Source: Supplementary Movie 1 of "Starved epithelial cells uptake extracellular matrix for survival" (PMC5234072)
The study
The authors use cultured MCF10A cells, a non-transformed human mammary epithelial line, and mouse mammary glands to ask how integrins and the extracellular matrix protein laminin relate to cell survival and mTORC1 signalling when growth factors or food are limited.

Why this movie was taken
It is a live companion to fixed-cell staining of laminin and the lysosomal marker LAMP1. MCF10A cells were transfected with LAMP1-mRFP, starved of serum, EGF and insulin for 24 h, then given purified laminin labelled with Alexa-647. Single panel, two colours: red is presumably LAMP1-mRFP and green presumably the labelled laminin (the colours are not stated for the movie). Transfection is transient, so not every cell need carry the red marker. Point-scanning confocal, 60x oil lens, 37 °C. The methods give one image every 10 s over 60 min; the part of that period shown in this file is not stated, and many frames are repeats. No clock or scale bar is visible in the frames supplied.

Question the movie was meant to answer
Where is the added laminin relative to the cells and their LAMP1-labelled compartments, and does this change over time?

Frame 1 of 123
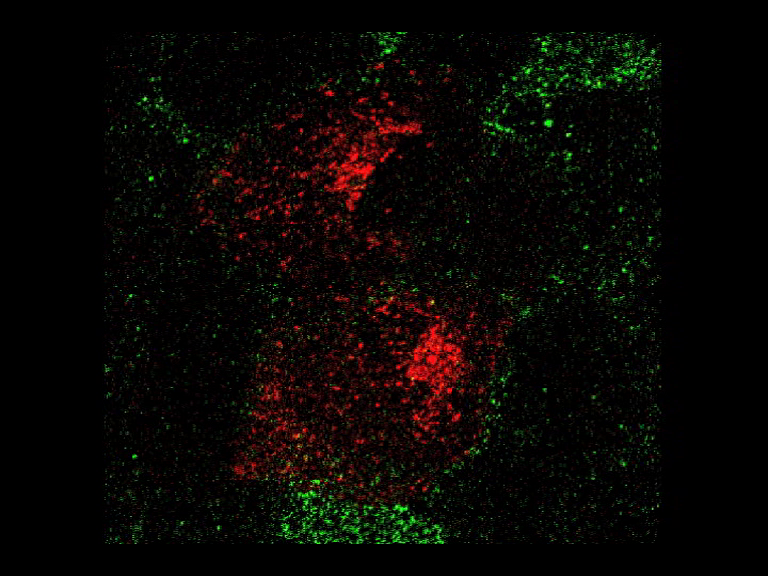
These MCF10A mammary epithelial cells have gone 24 h without serum, EGF or insulin, and have now been given labelled laminin, the basement-membrane protein they normally bind through integrins such as α6β4 and α3β1. Bound matrix can be internalised with its integrins, or matrix can be engulfed by macropinocytosis as in breast cancer cells (PMC10791009), and delivered through endosomes to lysosomes, whose proteases could break it down to amino acids. Lysosomes are also where mTORC1 senses amino acids, so laminin reaching them might help starved cells keep signalling. The movie asks whether laminin gets there.

Two cells express LAMP1-mRFP, which marks late endosomes and lysosomes. In each, many puncta crowd into a dense cluster, with others scattered towards the edge; in the upper cell the cluster borders a signal-free hollow, probably the nucleus. In HeLa cells, withdrawing serum together with amino acids gathers lysosomes this way (PMC4893818), but one frame cannot show that starvation caused it here.

Laminin is mostly outside these two cells, in patches along their margins and probably on exposed substrate, plus scattered spots that could lie on or in unmarked neighbours. A few spots in the lower cell, near its periphery and around the cluster, carry both signals. They are about as rare as chance crossing would give, so they are weak evidence of early uptake.

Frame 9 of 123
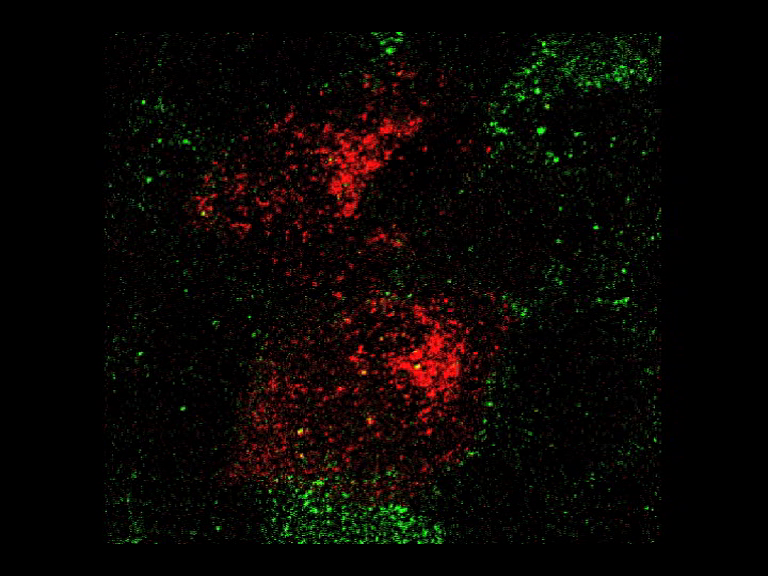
Laminin now appears in compact spots that coincide with LAMP1 compartments, which fits integrin-bound matrix being internalised and passed to late endosomes or lysosomes. In the lower cell, several distinct puncta carry both signals: one sits within the dense lysosomal cluster, and others lie in the surrounding cytoplasm and toward the lower edge. The upper cell has fainter examples, at its far margin and in its juxtanuclear cluster. These spots are brighter and more discrete than the earlier ones, so noise is a less likely explanation, but a small focus shift or overlap in depth could still produce them.

The LAMP1 compartments have rearranged, and both clusters have changed outline, as expected if motors keep moving lysosomes along microtubules. Individual puncta cannot be matched across this gap, so neither fusion nor inward transport was actually seen.

Most laminin remains in the patches outside these cells, which barely changed; any uptake involves a small fraction.

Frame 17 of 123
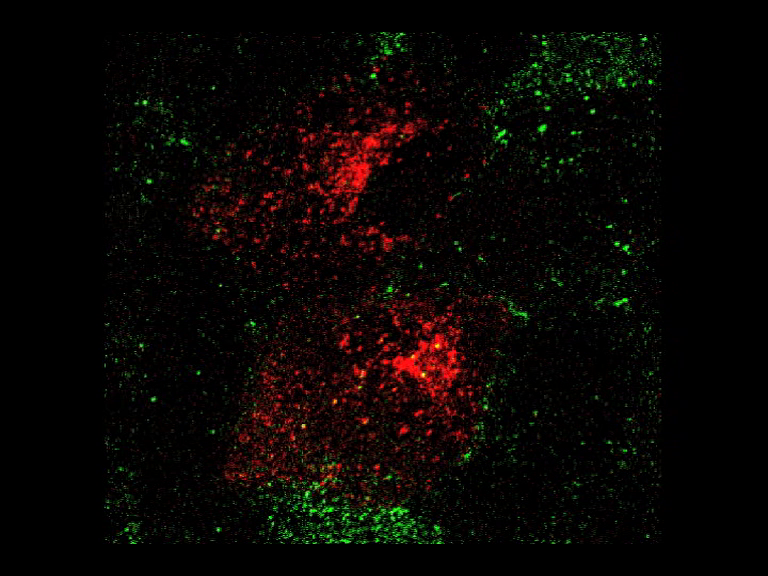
In the lower cell, more laminin now overlaps the dense juxtanuclear cluster of LAMP1 compartments: about three compact double-positive spots, against one clear spot before. That fits internalised laminin reaching the region where late endosomes and lysosomes gather. Dynein could carry loaded compartments inward, or laminin-bearing endosomes could fuse with lysosomes already there, but no spot can be followed into the cluster, and a slight focus change could also reveal spots already present.

Outside the cluster, double-positive spots remain close to earlier positions in the mid-cytoplasm and toward the lower edge, although the brightest one has dimmed. If these are the same compartments, their persistence argues against random noise and suggests that some laminin-bearing compartments move little while the LAMP1 network around them rearranges.

The upper cell shows no matching gain, and its earlier overlap at the far margin is not evident, so that evidence is weaker. The large extracellular laminin patches remain, with no visible depletion.

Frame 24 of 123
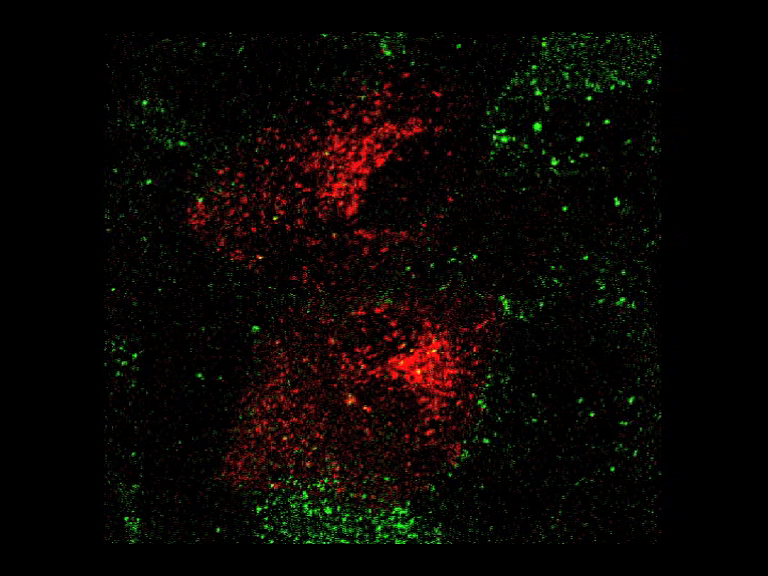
The upper cell now carries laminin in LAMP1 compartments too, so uptake probably isn't peculiar to the lower cell. Compact double-positive spots have appeared among its scattered peripheral lysosomes, with a fainter one below the nuclear hollow. Their position away from the main cluster would fit laminin-bearing endosomes meeting late endosomes or lysosomes in the outer cytoplasm, though arrival wasn't seen and overlap in depth remains possible.

In the lower cell, laminin still overlaps the juxtanuclear cluster at several points, but the spots have shifted, and there is no clear further gain. Several mid-cytoplasmic spots have gone, while a larger double-positive patch lies near their former positions. It could be fused or grouped compartments. This turnover weakens my earlier suggestion that these compartments stay put.

Bright laminin spots beside the upper cell, where no LAMP1-mRFP is seen, have also rearranged; some are probably endosomes in unmarked neighbours. The broad patch above them is about a sixth dimmer and finer-grained, while the basal patch is unchanged, so bleaching is not the likely cause. Unmarked cells may be clearing or reorganising that laminin, or it may have left focus.

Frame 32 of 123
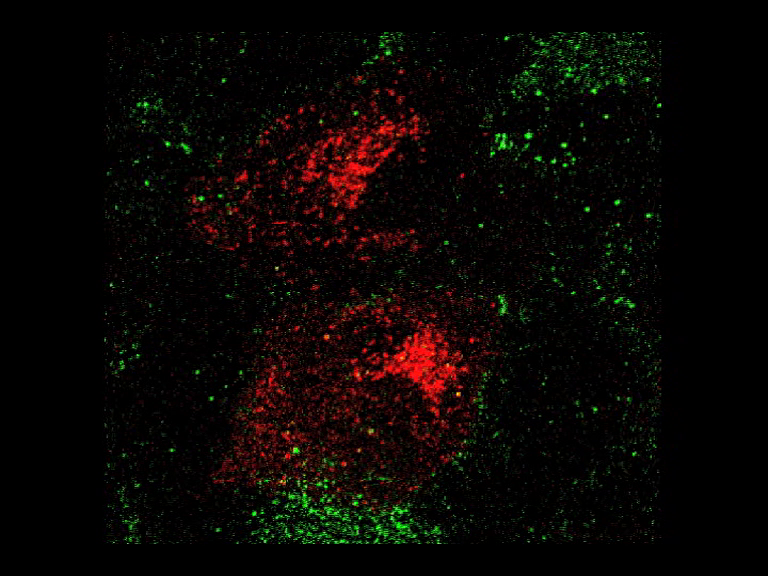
Laminin's overlap with LAMP1 compartments looks dynamic rather than steadily accumulating. In the lower cell, the juxtanuclear cluster keeps only one or two weak double-positive spots, though its overall size has hardly changed. Distinct ones now lie just outside it: at its lower flank, across the mid-cytoplasm and toward the cell's upper left. Loaded compartments may be moving in and out of the cluster, but none can be followed, and focus drift could swap which ones are visible. The net inward delivery I suggested earlier is therefore not supported.

In the upper cell, the peripheral double-positive spots have mostly gone. Instead, several compact laminin spots with little or no LAMP1 lie within the cell's outer lobe and above its cluster; the lower cell has a bright one near its lower left. These could be early or recycling endosomes that have not met lysosomes, or laminin still on the surface. Loss of overlap alone does not show degradation.

The broad laminin patches persist.

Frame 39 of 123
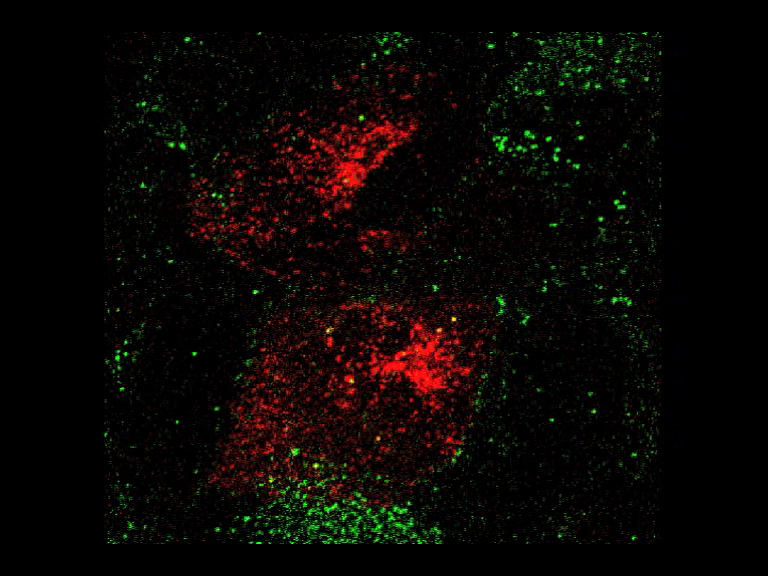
The lower cell still holds laminin in LAMP1 compartments, but at a changing set of sites, so late endosomes and lysosomes probably keep moving and exchanging contents. Compact double-positive spots now lie just above the juxtanuclear cluster and in the central cytoplasm beyond its left tip, while the bright one at its lower flank has gone. Others, in the upper-left cytoplasm and below the cluster, sit close to earlier spots and may be the same compartments. The cluster has changed outline, with arms reaching outward, but not its overall size. These changes come in one step between distinct images, so neither transport nor fusion can be followed, and a focus shift could contribute.

In the upper cell, LAMP1 compartments are packed more tightly beside the nuclear hollow, with one weak laminin overlap. Laminin spots with little LAMP1 persist in its outer lobe, above its cluster and near the lower cell's lower-left edge. They could be surface-bound laminin or endosomes that have not met lysosomes.

The basal laminin patch shows no depletion, but the one beyond the upper cell is now about a third dimmer than at the first frame, so laminin there is being lost, reorganised or moved out of focus.

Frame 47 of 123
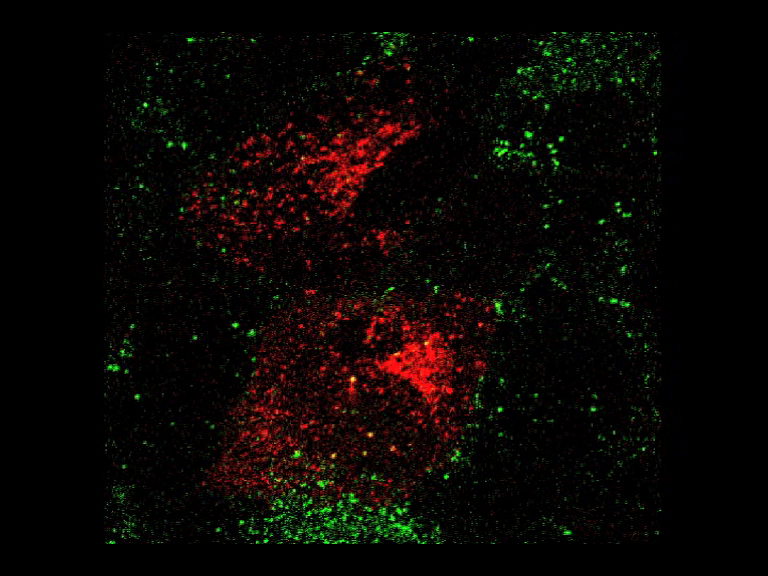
More LAMP1 compartments in the lower cell now carry laminin, roughly twice as many as before, and most lie in the cytoplasm below the juxtanuclear cluster, where about four compact double-positive spots stand against one or two. The one in the central cytoplasm has hardly moved and is brighter, so it may be a single late endosome or lysosome that holds laminin while its neighbours turn over. Overlap at the upper left and the brightest spot above the cluster have gone; two small spots remain on the cluster's upper edge. The cluster has changed shape again at much the same size, as expected if motors keep shuffling lysosomes within it. Movement, fusion or a focus change could explain the redistribution.

In the upper cell, LAMP1 puncta have spread out more, with a few weak laminin overlaps, while the bright laminin spot above the cluster has gone. By contrast, the laminin spot near the lower cell's lower-left margin stays put with little LAMP1, which favours laminin held at the surface or substrate. The broad patches persist.

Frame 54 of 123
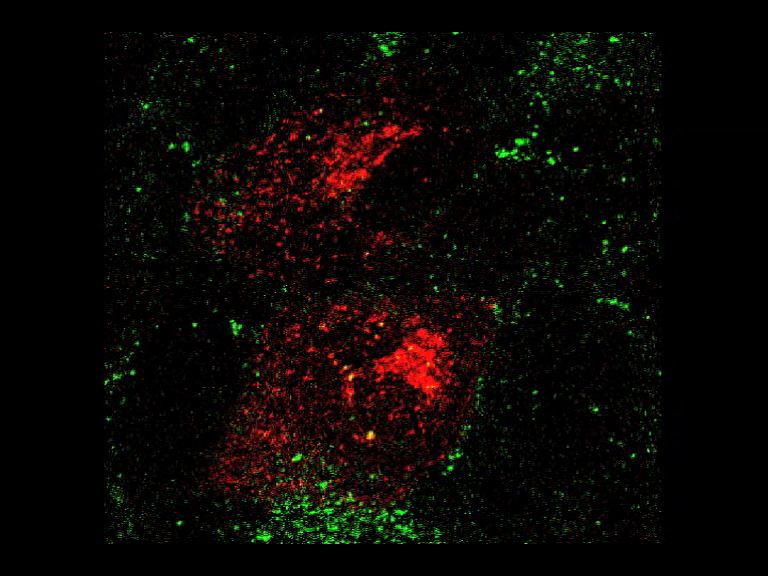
Two LAMP1 compartments in the lower cell have probably kept their laminin while others around them turned over, as expected if cargo stays for a time in individual late endosomes or lysosomes. The double-positive spot in the central cytoplasm is still there, above the same elongated LAMP1 structure, and now has a second one beside it. The spot below it has held its position but grown larger and brighter. It could have fused with a neighbour, received more laminin or come into better focus. The other three double-positive spots toward the lower edge are gone, so the gain there was not sustained.

Laminin again overlaps the juxtanuclear cluster at a few small points, and a few spots lie above it. With no path visible between them, exchange with the cluster remains a guess.

The upper cell shows only a few weak overlaps. Laminin in an unmarked region beside it has gathered into a tighter group, possibly clustering endosomes or surface-bound matrix. The broad patches persist.

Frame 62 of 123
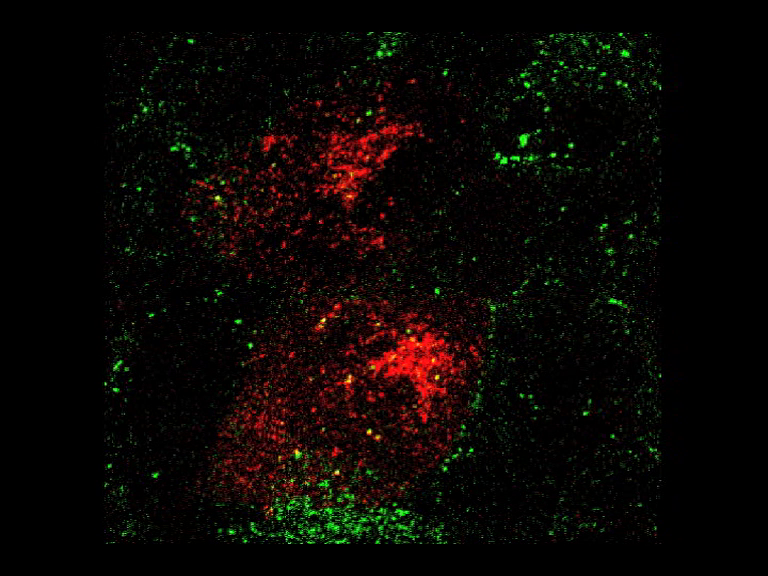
The lower cell now holds laminin in more separate LAMP1 compartments, consistent with continued exchange among late endosomes and lysosomes. The enlarged double-positive spot below the central cytoplasm has been replaced by two smaller ones side by side. One loaded compartment may have divided, or two that were touching may have separated, which would make the earlier enlargement grouping rather than a lasting fusion. The central double-positive spot remains, making it the best candidate for a compartment that retains laminin. Overlap has also strengthened at the upper left, at the juxtanuclear cluster's edges and toward the cell's base.

The long-lived laminin spot near the lower-left margin now overlaps LAMP1, so my earlier preference for surface-held laminin is weaker: it may be an endosome that has met a lysosome, though a lysosome passing above or below would look the same.

The upper cell regains one clear double-positive spot in its outer lobe and weak overlaps in its cluster. Beyond it, the fine-grained laminin patch has broken up into separate spots on a dimmer background, which could be clustering or uptake by unmarked cells. The basal patch persists.

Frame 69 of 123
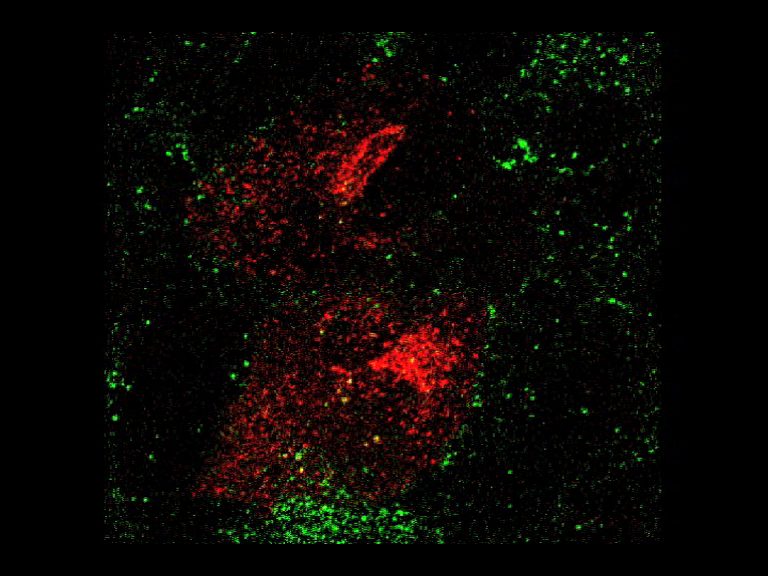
The lower cell's LAMP1 compartments carry laminin at fewer sites, so part of the last gain in overlap was again temporary. Double-positive spots have faded at the upper left and along the flank of the juxtanuclear cluster; one small spot lies within the cluster, whose downward branch has shortened. At the cell's base the earlier spot has gone, but others have appeared near the lower-left laminin spot. Exchange of cargo, movement out of the focal plane or loss of laminin signal could each explain the fading, so it isn't evidence of degradation.

The central double-positive spot persists, with another now below it, which strengthens the case for a compartment that holds laminin. Of the pair nearer the base, one remains clear and its partner is dim. The lower-left spot has stayed in place but most of its LAMP1 overlap has gone, as expected if a lysosome had only passed over laminin held at the surface or substrate.

In the upper cell, LAMP1 compartments have drawn into a narrow, two-stranded band along the nuclear hollow, probably gathered on perinuclear microtubules, with weak laminin overlap at its lower end. Its outer-lobe double-positive spot has gone. The broad laminin patches persist.

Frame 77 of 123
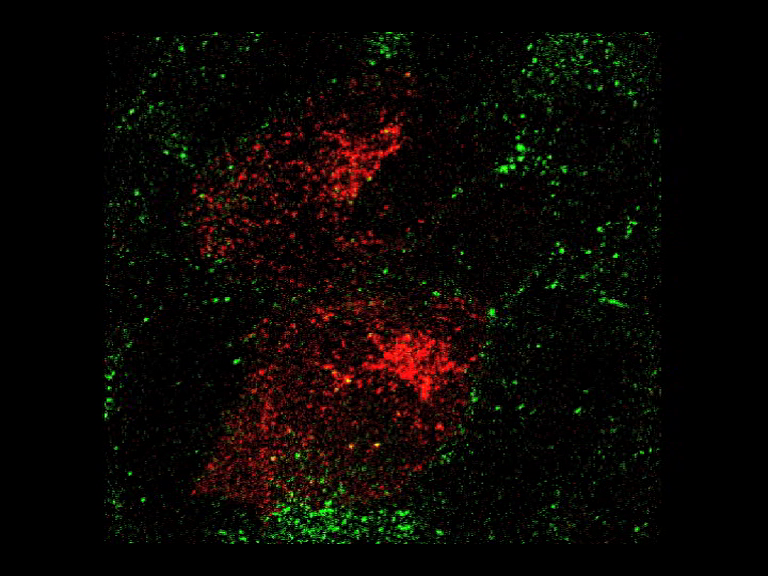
Lysosomes in the upper cell have loosened from their tight band, so gathering there along the nuclear hollow was transient, as expected if opposing motors keep redistributing them. LAMP1 compartments now form a broader, branched network beside the hollow, with small double-positive spots at its upper end, on its nuclear side and near its base. Laminin therefore still meets LAMP1 compartments in this cell, though at different sites.

In the lower cell, the central double-positive spot persists, again supporting a compartment that retains laminin, although the one below it has gone. Toward the base, two clear double-positive spots lie farther apart than the earlier pair; if they are the same compartments, they have separated and the dim partner has recovered, so its fading was not degradation. The cluster has regained its downward branch and lost its internal laminin spot. The lower-left spot now shows little LAMP1, reviving the chance-crossing explanation.

In an unmarked neighbour, grouped laminin has broken into separate spots, favouring mobile endosomes over fixed matrix, barring a focus shift. The broad patches persist.

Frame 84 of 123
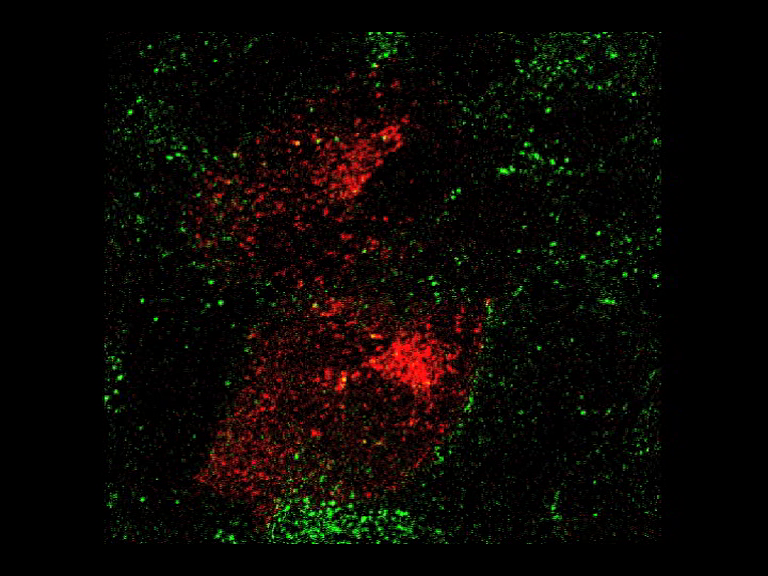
Laminin now meets LAMP1 compartments more clearly in the upper cell's outer cytoplasm, again fitting uptake into late endosomes or lysosomes away from the nucleus. Compact double-positive spots have appeared outside its juxtanuclear cluster, toward the upper margin, while small overlaps remain at the cluster's upper and lower ends. The cluster has drawn together again along the nuclear hollow, so lysosome gathering there seems to fluctuate independently of laminin loading.

In the lower cell, the central double-positive spot persists, still the best candidate for a compartment retaining laminin. Another at the juxtanuclear cluster's upper-left edge is brighter, and one has appeared near the cell's upper margin. The pair toward the base is dimmer in both markers and closer together. Loss of both signals favours a focus change or replacement by other compartments over laminin degradation alone. The cluster has rounded up, its downward branch now faint.

The basal laminin patch shows no depletion. The one beyond the upper cell has not changed since the last image, but is clearly sparser and more spotted than at the first frame.

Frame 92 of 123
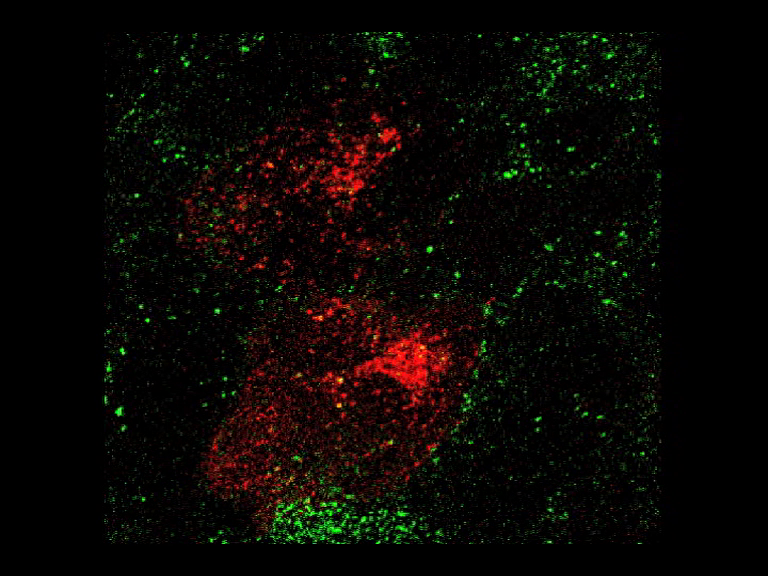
Laminin again overlaps the lower cell's juxtanuclear LAMP1 cluster, with small double-positive spots in its upper part and right flank, while the bright one at its upper-left edge has faded to a weak trace. Loaded late endosomes or lysosomes may have moved in, or laminin may have passed between compartments, but no path is visible.

The central double-positive spot persists and is now compact and round, still the best candidate for a compartment retaining laminin; it has kept its distance from the cluster while both shift slowly across the field with the cell. A second has reappeared below it. Of the dim pair toward the base, one spot may remain, displaced and richer in laminin than LAMP1. The cell's pointed lower-left margin is now rounded, possibly a small retraction.

In the upper cell, the cluster has loosened again and the double-positive spots toward the upper margin have gone, leaving one in the outer cytoplasm, so that gain was temporary; laminin spots remain at the cluster's upper end. A bright laminin spot without LAMP1 has appeared between the cells, perhaps surface-bound or in an early endosome. The broad patches persist.

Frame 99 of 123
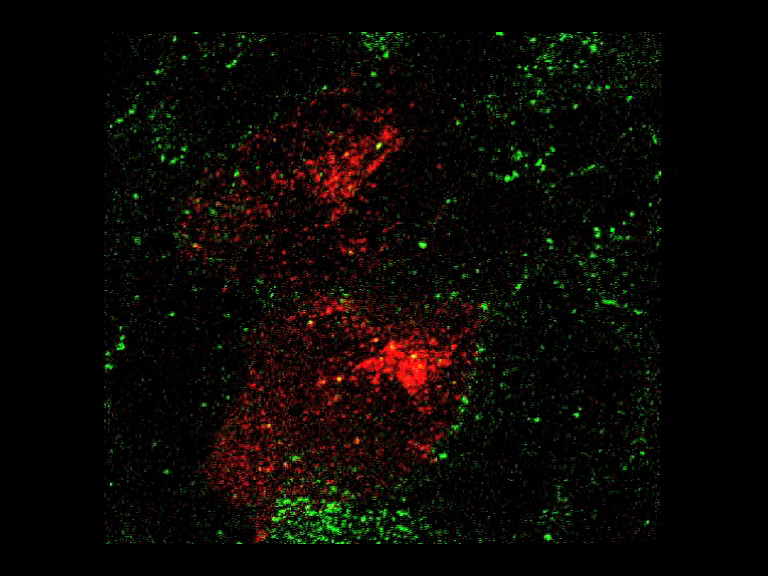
Laminin now sits brightly among the upper cell's juxtanuclear LAMP1 compartments: one compact spot at the cluster's upper end carries more laminin than earlier overlaps there. Weaker laminin spots lay at this end in the preceding images, so a laminin-rich endosome may have been reaching or exchanging with the lysosome gathering zone for some time; docking, fusion and overlap in depth all remain possible. The cluster has drawn back into a straight-edged band along the nuclear hollow, another swing in lysosome gathering. Smaller double-positive spots lie below the hollow and in the outer lobe.

In the lower cell, the central double-positive spot persists, smaller but sharp, still at the same distance from the cluster, supporting retention of laminin in one compartment; the one below it has gone again. Others now mark the upper-left cytoplasm and the upper part of the cluster, which has become denser in its lower lobe. The cell has also pushed an LAMP1-containing extension farther along the edge of the basal laminin patch, where adhesion to laminin may guide it.

The laminin spot between the cells persists but has shifted slightly, favouring a mobile endosome or loosely held surface laminin over fixed matrix. The broad patches persist.

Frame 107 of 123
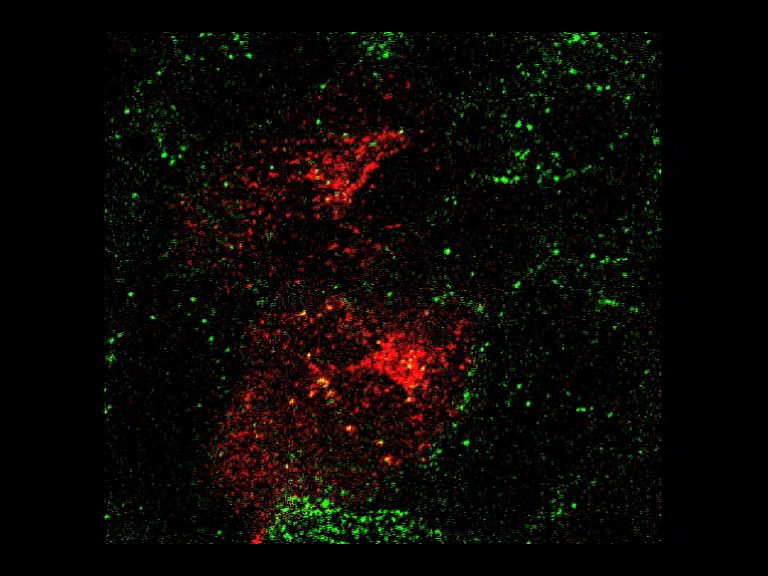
Laminin now occupies more LAMP1 compartments in the lower cell than in any earlier image, again fitting internalised matrix spread among late endosomes and lysosomes. Several small double-positive spots lie within the juxtanuclear cluster and one just below its tip, while others mark the upper-left cytoplasm and form a scatter toward the base. Earlier gains faded, laminin signal has brightened generally, and a focus change could reveal many spots at once, so net accumulation is suggested but not established.

The sharp central double-positive spot, which had kept a fixed distance from the cluster, has left its site. A larger, irregular one lies slightly farther from the cluster, where a fainter spot lay before. The compartment may have moved outward and joined that neighbour, or the neighbour may have brightened as it left.

In the upper cell, the bright laminin spot has dimmed or moved, but a double-positive spot still marks the cluster's upper tip, so laminin keeps meeting LAMP1 compartments there even if individual contacts change. The cluster is two-stranded again.

The laminin spot between the cells, if it is the same one, has moved farther, which argues against fixed matrix. The basal patch persists; the one beyond the upper cell is now mostly scattered spots.

